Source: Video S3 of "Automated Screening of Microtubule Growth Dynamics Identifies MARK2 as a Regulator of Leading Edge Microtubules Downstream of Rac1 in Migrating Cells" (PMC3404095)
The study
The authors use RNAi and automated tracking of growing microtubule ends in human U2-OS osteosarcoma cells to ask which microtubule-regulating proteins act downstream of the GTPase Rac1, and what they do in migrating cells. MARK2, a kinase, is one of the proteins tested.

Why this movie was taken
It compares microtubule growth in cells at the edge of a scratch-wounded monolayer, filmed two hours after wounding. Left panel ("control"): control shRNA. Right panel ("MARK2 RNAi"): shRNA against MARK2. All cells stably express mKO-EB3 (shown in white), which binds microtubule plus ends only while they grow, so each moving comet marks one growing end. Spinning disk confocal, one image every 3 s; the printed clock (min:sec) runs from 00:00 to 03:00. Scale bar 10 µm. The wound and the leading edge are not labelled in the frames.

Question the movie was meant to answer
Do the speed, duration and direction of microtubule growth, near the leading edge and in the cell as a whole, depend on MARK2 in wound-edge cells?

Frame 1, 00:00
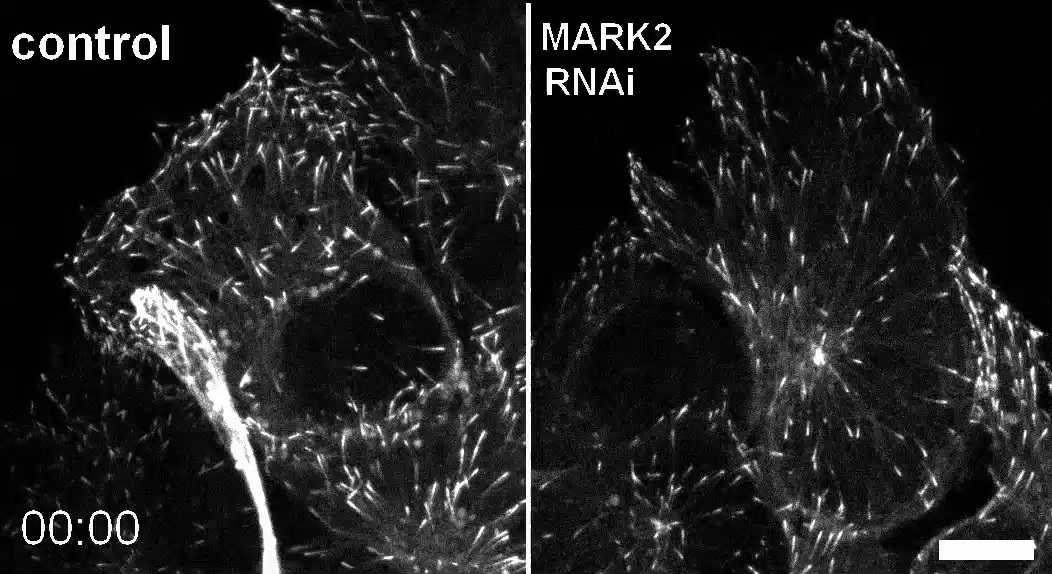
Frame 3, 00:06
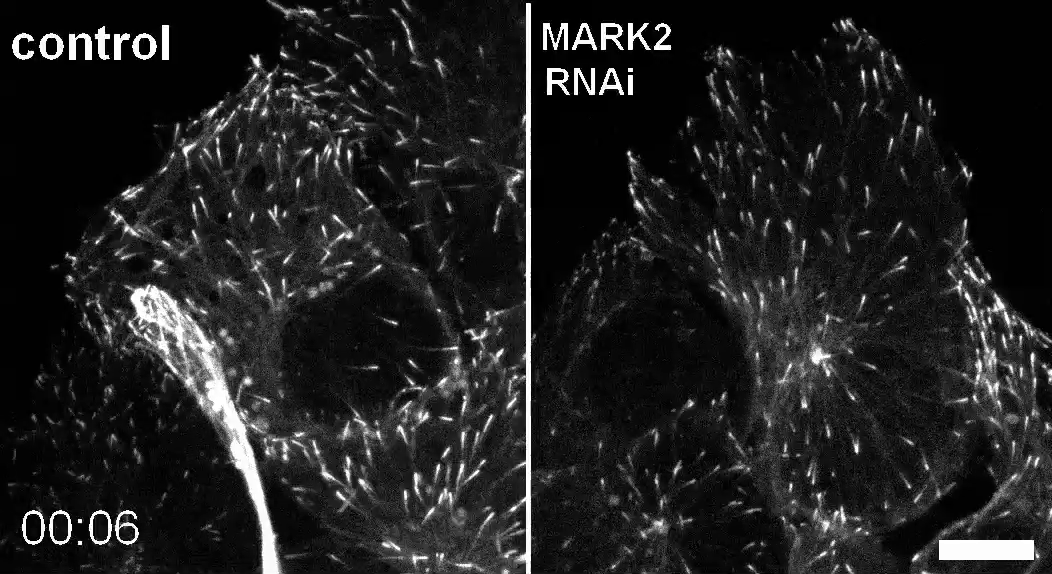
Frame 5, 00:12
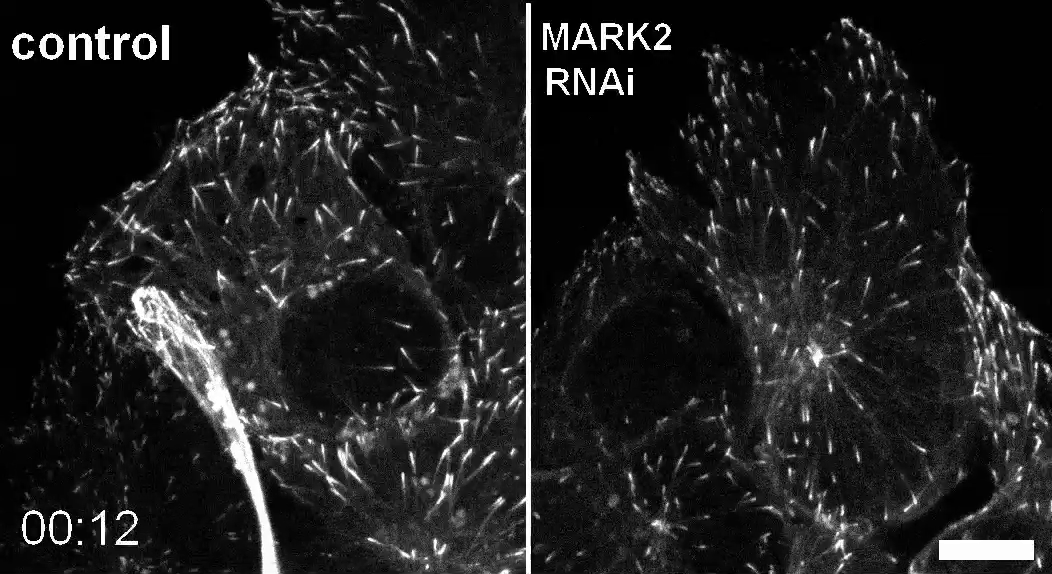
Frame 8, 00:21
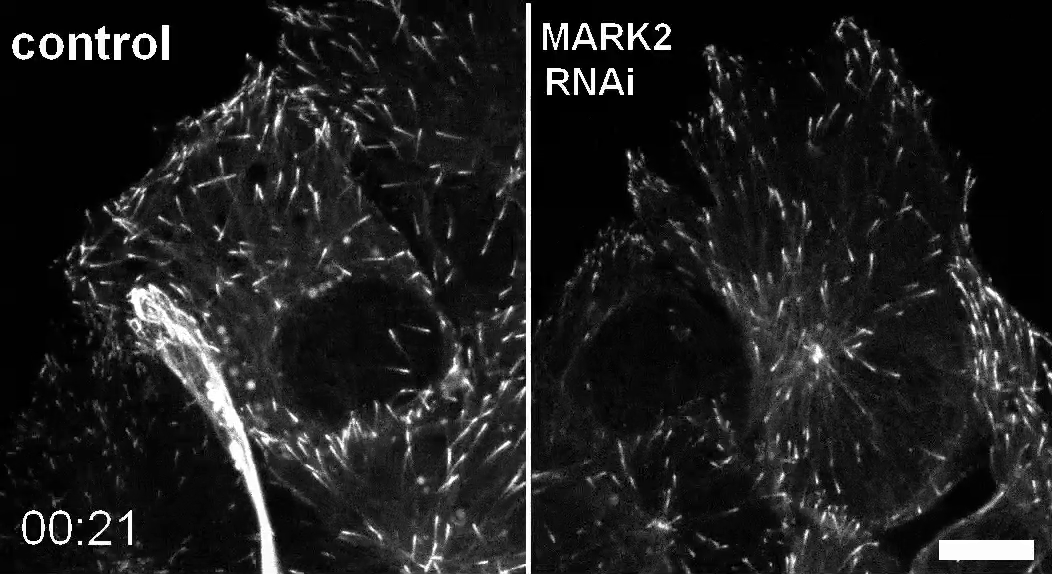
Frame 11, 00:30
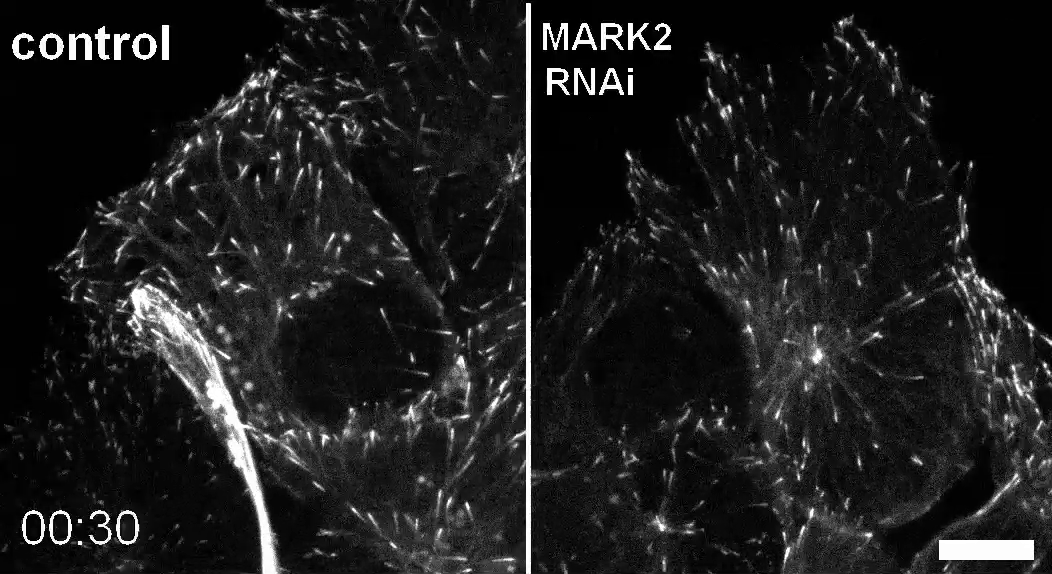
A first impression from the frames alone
Plus ends at the front run along the edge in the control but more often head straight at it after MARK2 depletion, and they grow faster there. Seen: control comets crowd the margin at crossing, often edge-parallel angles, while depleted-cell comets approach the lobed edge more radially. The earlier tracking gave a median of about 9 µm/min with 25% within 45° of outward in the control, against about 12 µm/min with 39 to 50% outward in the depleted cell. Farther in, directions were similar, so the directional difference is confined to the front. Inference: MARK2 may help ends slow, bend or slide along the front cortex, for example by loosening microtubule-associated proteins so that ends deflect. Edge shape and comet crowding are strong alternatives, a rougher test in isolated cells did not show the difference, and there is only one cell per condition.

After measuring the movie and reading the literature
Faster front microtubules, already published; direction claim shape-dependent
In one MARK2-depleted cell, microtubule ends at the front grow faster than in one control cell, as the source paper reports, but whether they head more directly at the edge depends on whether the lobed edge itself or its smoothed outline is the reference.

A growing microtubule end that reaches the front of a migrating cell can stop, or turn and run along the edge. The first reader saw edge-running ends in a control cell and faster, head-on ends after MARK2 depletion. Cause cannot be tested here: there is one focal cell per condition and no wound-edge rescue.

The speed half is right for this pair. Within 5 µm of the front, comets move at a median of 8.4 µm/min in the control and 11.8 in the depleted cell (365 and 389 tracks). The gap holds in 4 of 4 time quarters, 3 of 3 shared density classes and 4 of 4 linking radii, though it narrows with crowding and with the shortest radius. It extends at least 15 µm inward. Against a simple reading, neighbouring cells of unknown depletion range from 4.6 to 12.8 µm/min in the same frames, so attribution to MARK2 leans on the paper's many-cell plots.

The direction half depends on the outline. Against the real edge, the fractions of edge-parallel ends are 0.59 and 0.67, with overlapping intervals once edge blocks are resampled. Against an outline smoothed over about 5 µm they are 0.54 and 0.23, without overlap. Comet axes, which need no linking, agree. The depleted front is folded into lobes, and ends run up them. Straight outward growth in that cell would give about 0.5 and 0.00 for the two outlines, so shape supplies most of the change but not all. No such calculation is safe for the control, whose centre is not visible.

In isolated cells, one per condition, depletion under CA-Rac1 raises speed from 9.3 to 12.5 and lowers edge-parallel growth strongly only on the smoothed outline (0.69 to 0.31; local 0.69 to 0.60). GFP-MARK2 gives 0.55 and 0.56. Without Rac1 activation neither speed nor direction clearly changes.

The main finding is not new. Figure 6 plots it and draws tracks on what appear to be these same cells, the text states it, and the Discussion offers a similar mechanism. Methods passages read give no rule for drawing the edge. In Figure 3B the MARK2 example is the only lobed one under CA-Rac1 and also the only low bar in 3C, which fits a shape confound. Figure 8A does not: its depleted fronts are not obviously more lobed.

What is left is a caution about a measure, seen in one pair. I put a mainly shape-led effect across cells at 0.3. Micropatterned or shape-matched wound-edge cells with rescue would decide.

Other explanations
1. Direct MARK2 control of bending or sliding at the cortex, about 25%. For: many-cell Fig 6E (edge-parallel about 39 vs 21%, read by eye), Fig 4G rescue under CA-Rac1, GFP-MARK2 at the leading edge (Fig 7), observed RNAi comets above the radial null. Against: no local-edge decrease in this pair. Mechanism (MAP loosening) is untested by any movie.
2. Cell-to-cell variation, about 40% for direction and 25% for speed. For: 4 neighbours range from 4.6 to 12.8 µm/min within the two panels; the upper-right control neighbour has an edge-parallel fraction of only 0.27 on the smoothed outline (44 tracks), like the depleted cell. Against: the paper plots many cells for speed. This rival overlaps with front shape.
3. Crowding or mislinking, about 5%. For: the gap narrows as density rises. Against: largest among sparse comets; comet axes need no linking.
4. Bleaching, drift, threshold, about 2%.
5. Off-target or dose effect on speed, about 15%. For: GFP-MARK2 raised speed further instead of rescuing it. Against: second shRNA.

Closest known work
PMC3404095 (source, opened): reports the speed and direction findings in the same experiment and the same 5 µm band, and a similar mechanism. What is left is only the check that the angle depends on the edge outline. PMC12058119 (opened, passages around search words): MARK2 and CAMSAP2 in Golgi reorientation of wound-edge HT1080 cells; the passages show no plus-end speed or angle analysis; its reference list names Pasapera 2022 on MARK2, myosin II contractility and adhesions, which a check did not return and I did not read. PMC6597755 and PMC6369537 (abstracts only): MARK2 on retraction fibres; centrosome loss, Rac1 and wound-edge arrays. Different questions. No closer paper in searches 17-19, 24, 25, 28, 29.

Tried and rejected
Rejected for speed in the focal pair: crowding, linking radius, time/bleaching, edge threshold. Rejected: that the speed gap belongs only to the front. Dropped from my first draft: that local direction is reversed (edge-block intervals overlap) and that both cells exceed a radial null (control null depends on an assumed centre). Neighbour cells did not replicate cleanly by panel. Mismatch with the paper: my isolated control is 0.70 edge-parallel on the local outline, 0.55 at 50 px and 0.39 on the hull, against about 0.31 plotted, so the paper's edge reference is not my local outline; CA-Rac1 agrees (0.69 vs about 0.74). Isolated-cell outlines come from one static mask; text areas were cut and the CA-Rac1+MARK2 RNAi mask takes in part of a neighbour.

